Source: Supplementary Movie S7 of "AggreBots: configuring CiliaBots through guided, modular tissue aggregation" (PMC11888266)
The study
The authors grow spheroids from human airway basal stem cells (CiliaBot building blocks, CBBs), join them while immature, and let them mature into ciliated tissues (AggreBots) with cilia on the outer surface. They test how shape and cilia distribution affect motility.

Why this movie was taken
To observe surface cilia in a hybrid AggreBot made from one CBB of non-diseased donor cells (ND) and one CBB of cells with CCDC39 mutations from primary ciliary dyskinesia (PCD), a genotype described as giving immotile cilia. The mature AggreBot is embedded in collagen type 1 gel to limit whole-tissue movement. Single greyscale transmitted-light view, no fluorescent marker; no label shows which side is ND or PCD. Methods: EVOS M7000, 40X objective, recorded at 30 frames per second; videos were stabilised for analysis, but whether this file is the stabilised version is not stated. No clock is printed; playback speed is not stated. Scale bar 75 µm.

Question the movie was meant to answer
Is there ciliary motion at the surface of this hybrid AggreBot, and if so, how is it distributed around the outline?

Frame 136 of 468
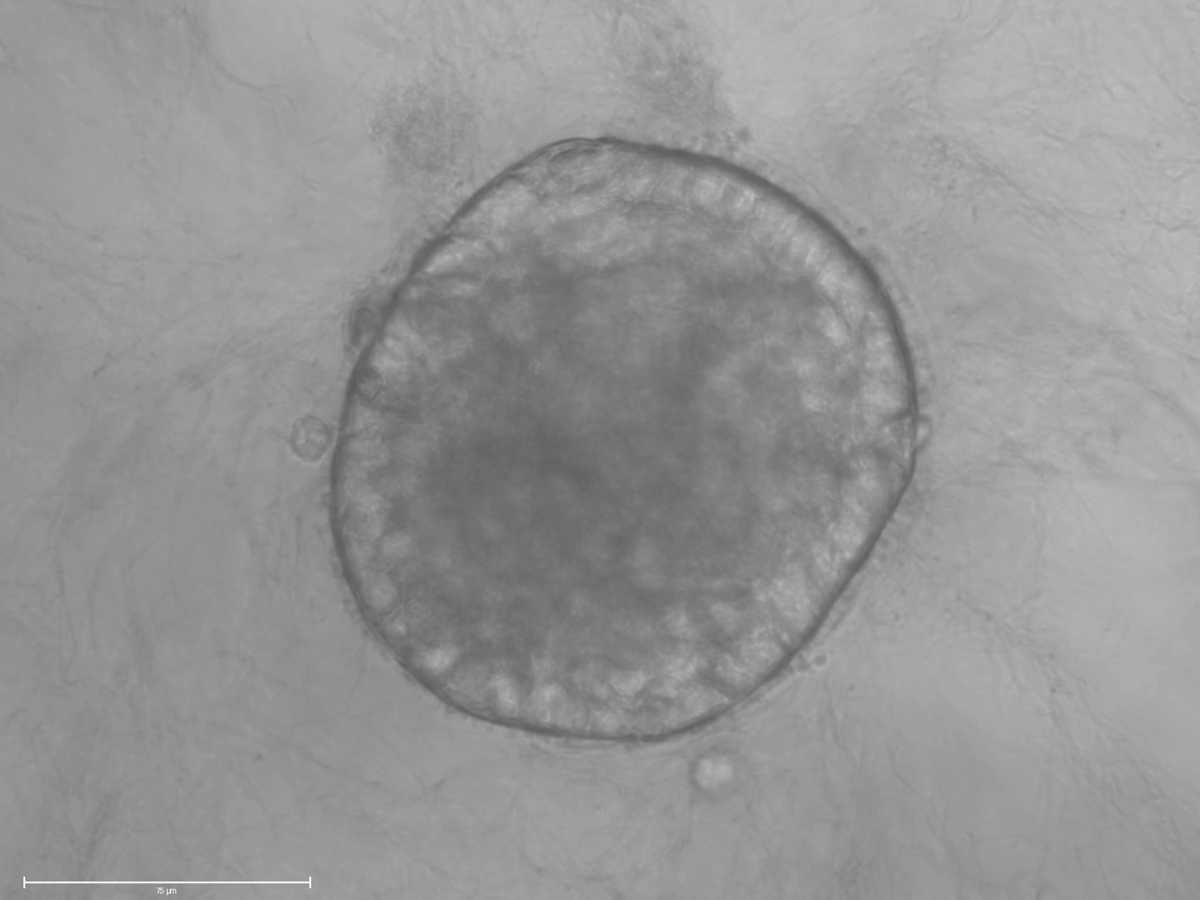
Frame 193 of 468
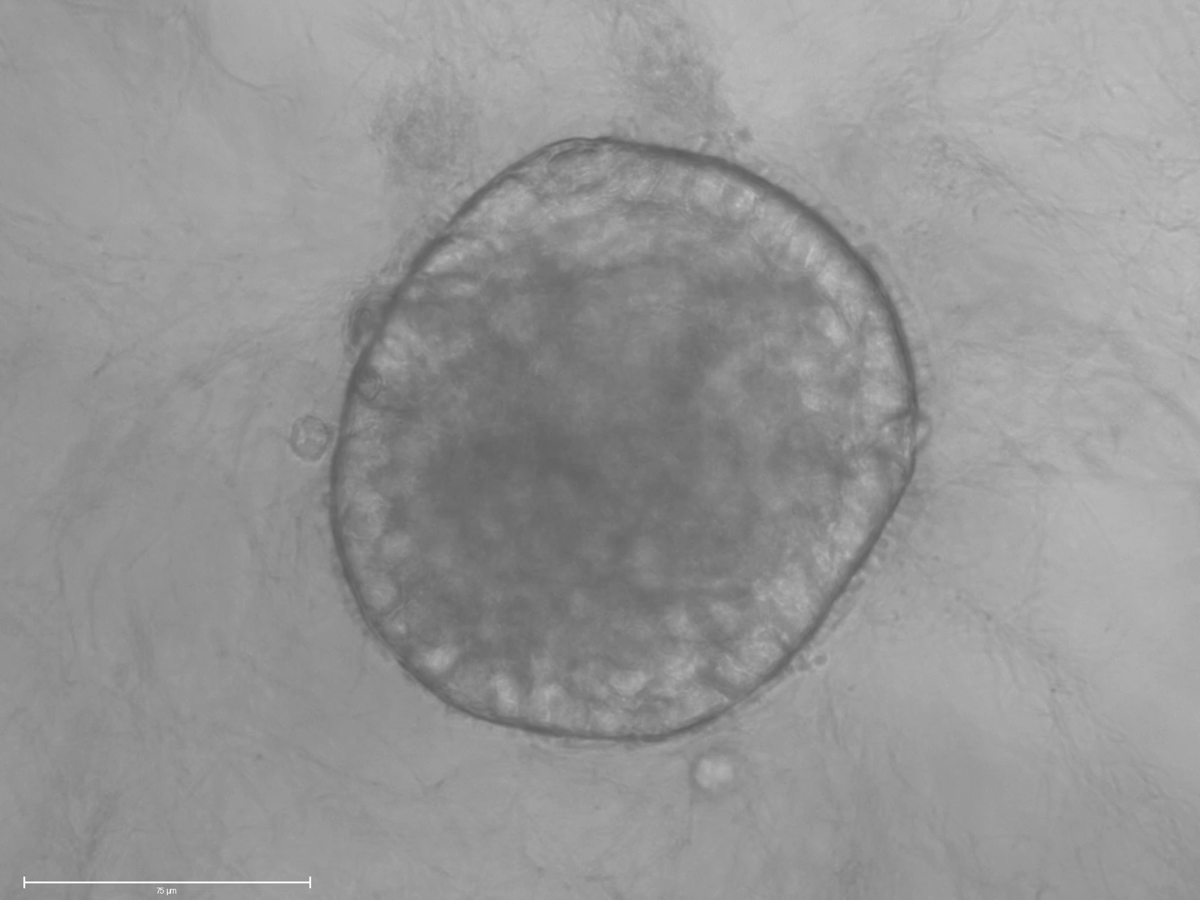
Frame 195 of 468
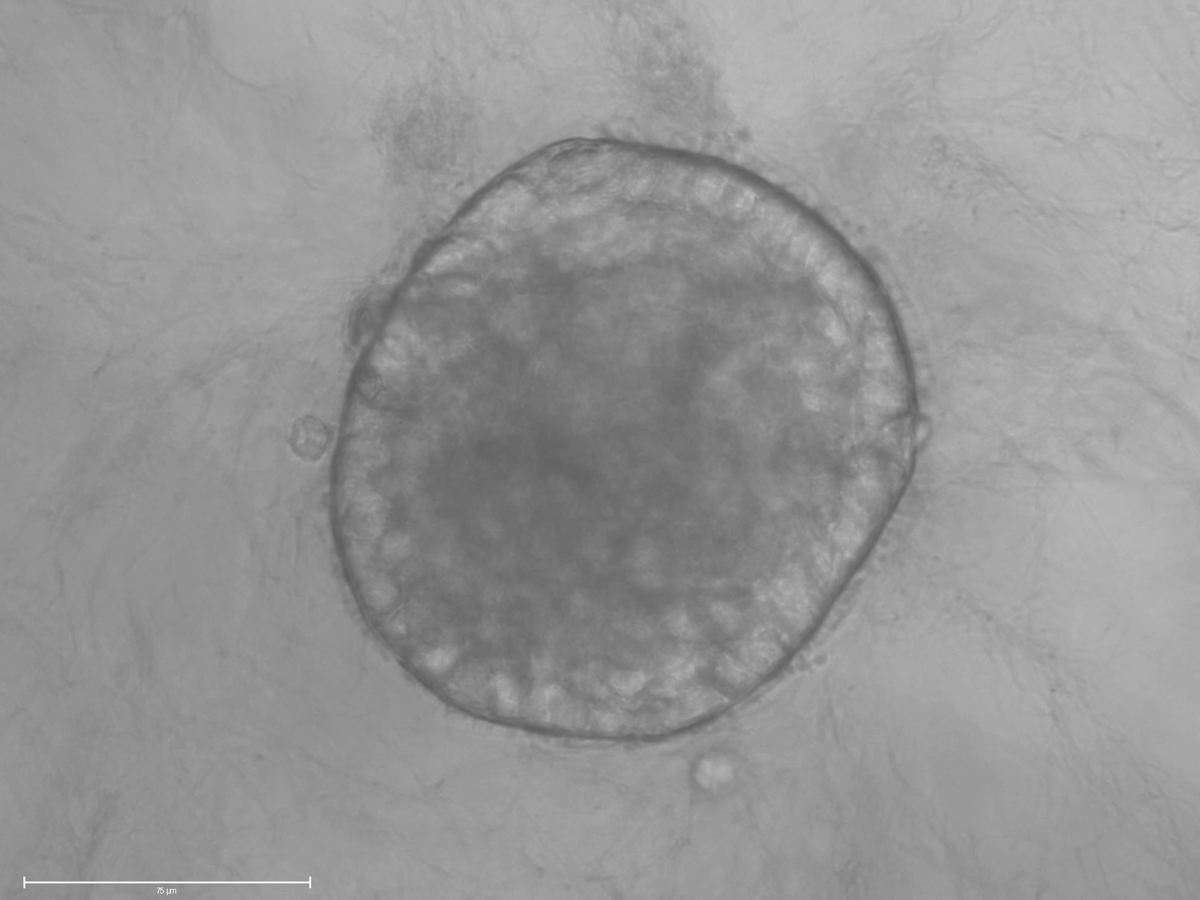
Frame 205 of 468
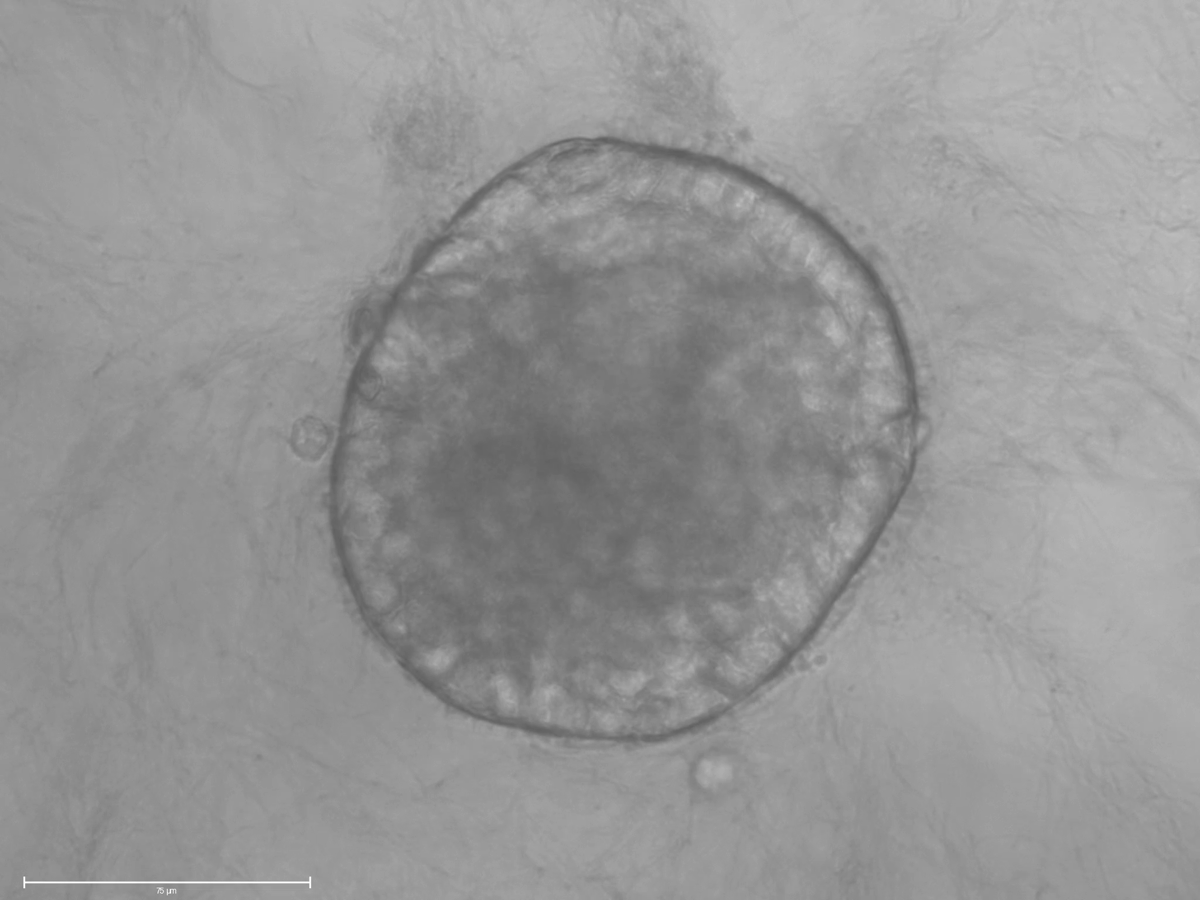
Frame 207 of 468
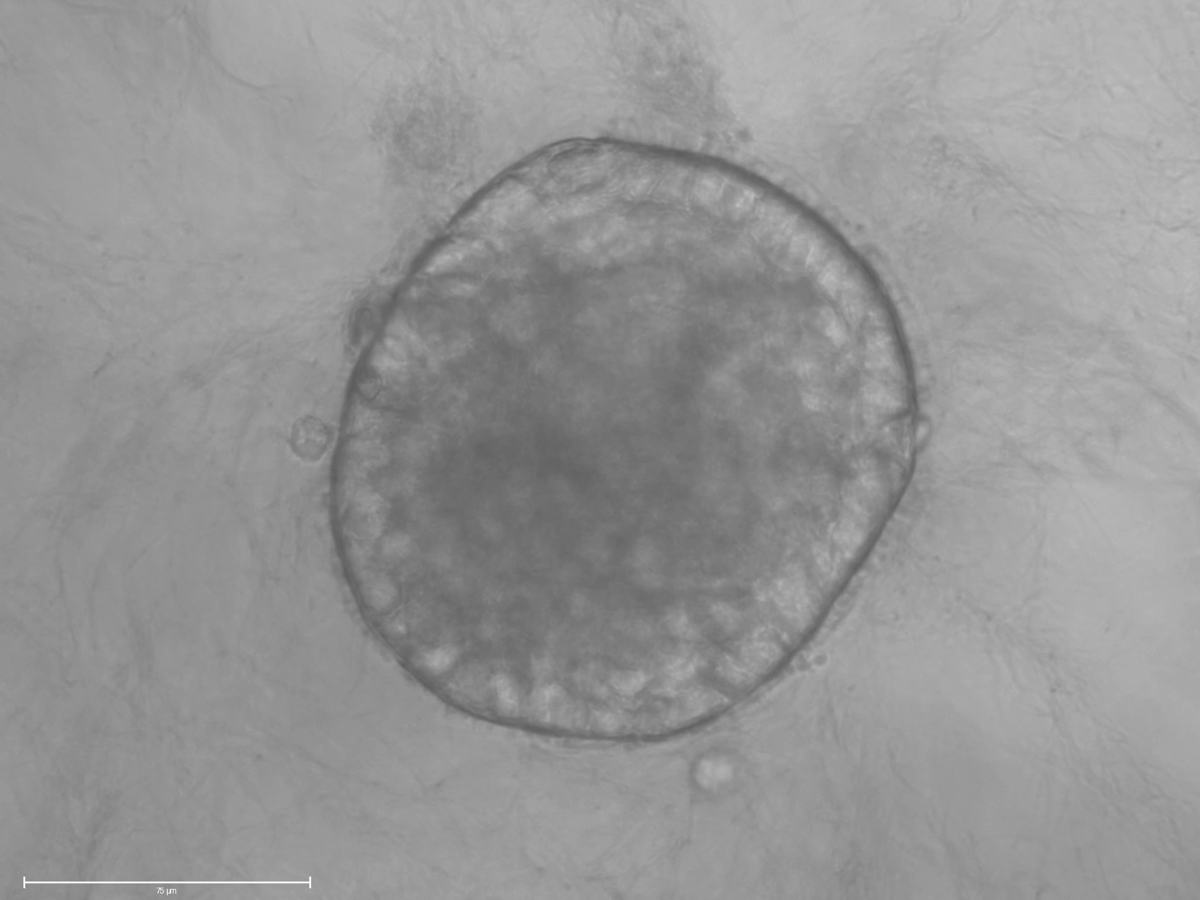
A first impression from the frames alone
A second, slower ciliary rhythm over the interior of the motile half. Seen: the notes measured shimmer at about 4 per second over the upper core, against 5–7 per second at the rim, and no rhythm in the lower core. The separate rate argues against blur or scattering from the rim beat. Inference: it is either a face-on cap of surface cilia loaded by gel, or cilia in an enclosed lumen of a tissue meant to be apical-out. A lumen would mean that some tissue kept inward polarity, or that cilia were trapped at fusion, giving motors that contribute no thrust.

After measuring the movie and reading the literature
Slow-beating cilia island inside the moving half
Well inside the outline of this mini-tissue lies an island of cilia-like beating that is clearly slower than the beating at the edge; both sister tissues filmed the same way also have inner islands, possibly cilia in hidden cavities, but they are not reliably slower there.

Airway spheroids grown without matrix are meant to carry their cilia outside. In this half-normal, half-PCD tissue the beating edge runs along the top and right. Depth could not be tested: there is one focal plane and no marker, and two substitutes I tried, texture grain and spot size, failed to separate in-focus from out-of-focus signal.

What is seen: in S7 (one tissue, one island) a bounded region of about 65 x 50 µm, well inside the outline, beats at 3.3-5.3 per second, median 4.3, while the rim's median is near 7. A block bootstrap puts the gap at 2.6 per second (95% interval 2.2 to 3.1). The lower core and gel are silent at these rates. The reader's observation holds with two corrections: the signal is present from the start, and it is several steady rhythms in separate places, not one. Rim blur, flicker and the codec do not explain it.

Interior islands recur in 3 of 3 hybrid movies, 7 islands in all. Their slowness does not repeat so well: 3 of 7 are clearly slower than their own rim, two are borderline, and two in S9 do not differ. In S8, signal outside the islands also slows inward, so slowness alone cannot identify a lumen. Five of seven islands lie in active-rim sectors, including the one in S7.

What is inferred: 6 of 7 islands are several times stronger than other tissue at the same inward distance, although a surface cap there should be weaker through defocus. One S8 island sits on a distinct round, dark-bordered profile, a second on a faint one, and one in S9 follows a cleft. I therefore favour cilia in lumens or deep folds, at about 60%, over patchy outer-surface cilia seen face-on, at about 30%. S7 itself shows no clear wall. Why its inner cilia are slow is untested, and aliasing at 30 frames per second is unlikely but not excluded; the S7 rim matches the published 7.1-7.7 Hz.

The paper's Fig. 4F heatmaps faintly show interior spots, but the passages read do not discuss them, and coverage is measured only along the surface. Its stained slices show tubulin only outside, which counts against inner cilia unless antibody failed to penetrate. Figs. 1 and 5 and the supplement text add nothing. The nearest known result is small internal lumens in apical-out nasal organoids; an inner-versus-outer rate in one tissue was not found. A focal series, or sections stained for tubulin and an apical marker, would decide it.

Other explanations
1. Face-on cap or patchy group of outer-surface cilia (about 30%). For: surface cilia must exist there; grain and spot size fit it equally well; S8 non-island signal also slows inward, 4.40/s at the rim to 3.06 at 16-25 µm, so slowing need not mean a lumen; surface cilia pressed by gel could be slow. Against: power excess in 6 of 7 islands and separate islands with quiet tissue between them.
2. Rim beat scattered or shaking the interior (about 3%). Against: in S7 the rates differ and the island is bounded; tissue shaking could add to S8, where the gel also moves.
3. Flicker, codec or stabilisation artefact (about 2%). Against: background and lower core are silent in S7.
4. Residual PCD cilia (about 5%). For: 2 of 7 islands (S8 A, S9 C) lie in sectors that did not pass my active-rim cut. Against: 5 of 7 do, including S7.
Separate caveat on rate: a faster beat aliased at 30 fps (about 5%) is not excluded by harmonics; 26/s would be far above the 7.1-7.7 Hz published for these tissues, which the S7 rim matches.

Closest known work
Nearest: PMC10762242 (passages opened), human apical-out nasal organoids whose z-views show 'a few of small lumens inside the differentiated organoid'. Same: internal lumens in apical-out ciliated organoids. Left as new: localised beating inside the outline of fused hybrids (3 of 3 movies), and an inner rate well below the rim rate (1 of 3 clearly).
Others opened in passages: PMC10811512 cilia-in spheroids turned cilia-out, matrix-grown first; PMC10220522 beating cilia in lumens of apical-in and on the outside of apical-out airway organoids, as separate organoids; PMC2214730 cilia-out bronchial spheroids mostly with a central lumen, beat about 9 Hz; PMC9089294 matrix-free apical-out organoids, no inner cilia in what I read; PMC12376695 background only; PMC12467051 published source, surface rate only.
Abstract only: PMC5364668, nasal PCD spheroids with a fluid-filled lumen and cilia outside.

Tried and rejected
- My earlier claim that slower islands repeat in all three movies: narrowed. Pooled block tests gave lower island rates in S8 and S9, but per-island bootstraps show S9 B (+0.02/s) and C (-0.16/s) no different from the rim, and S8 A and S9 A borderline.
- Cell-sized spots as proof of focus: rejected; defocused inner-band controls give spots of 2.1-4.7 µm, against 2.3-4.9 µm in the islands.
- Texture grain as a depth gauge: rejected; static texture imprints it (local correlation 0.32 patch, 0.46 rim band).
- Two clear vesicles in S8: narrowed to one clear, one faint.
- All islands in the motile half: narrowed to 5 of 7.
- Single 4/s rhythm and onset at frame 136: rejected.
- Flicker and codec: rejected.
- S8 gel fibres also move, so S8 C is weak. S7 non-island pixels at 20-40 µm read 3.72/s, probably spill-over from the island box or further small islands.
- A check ran out of memory; repeated as a check. Blocks and pixels are not fully independent.

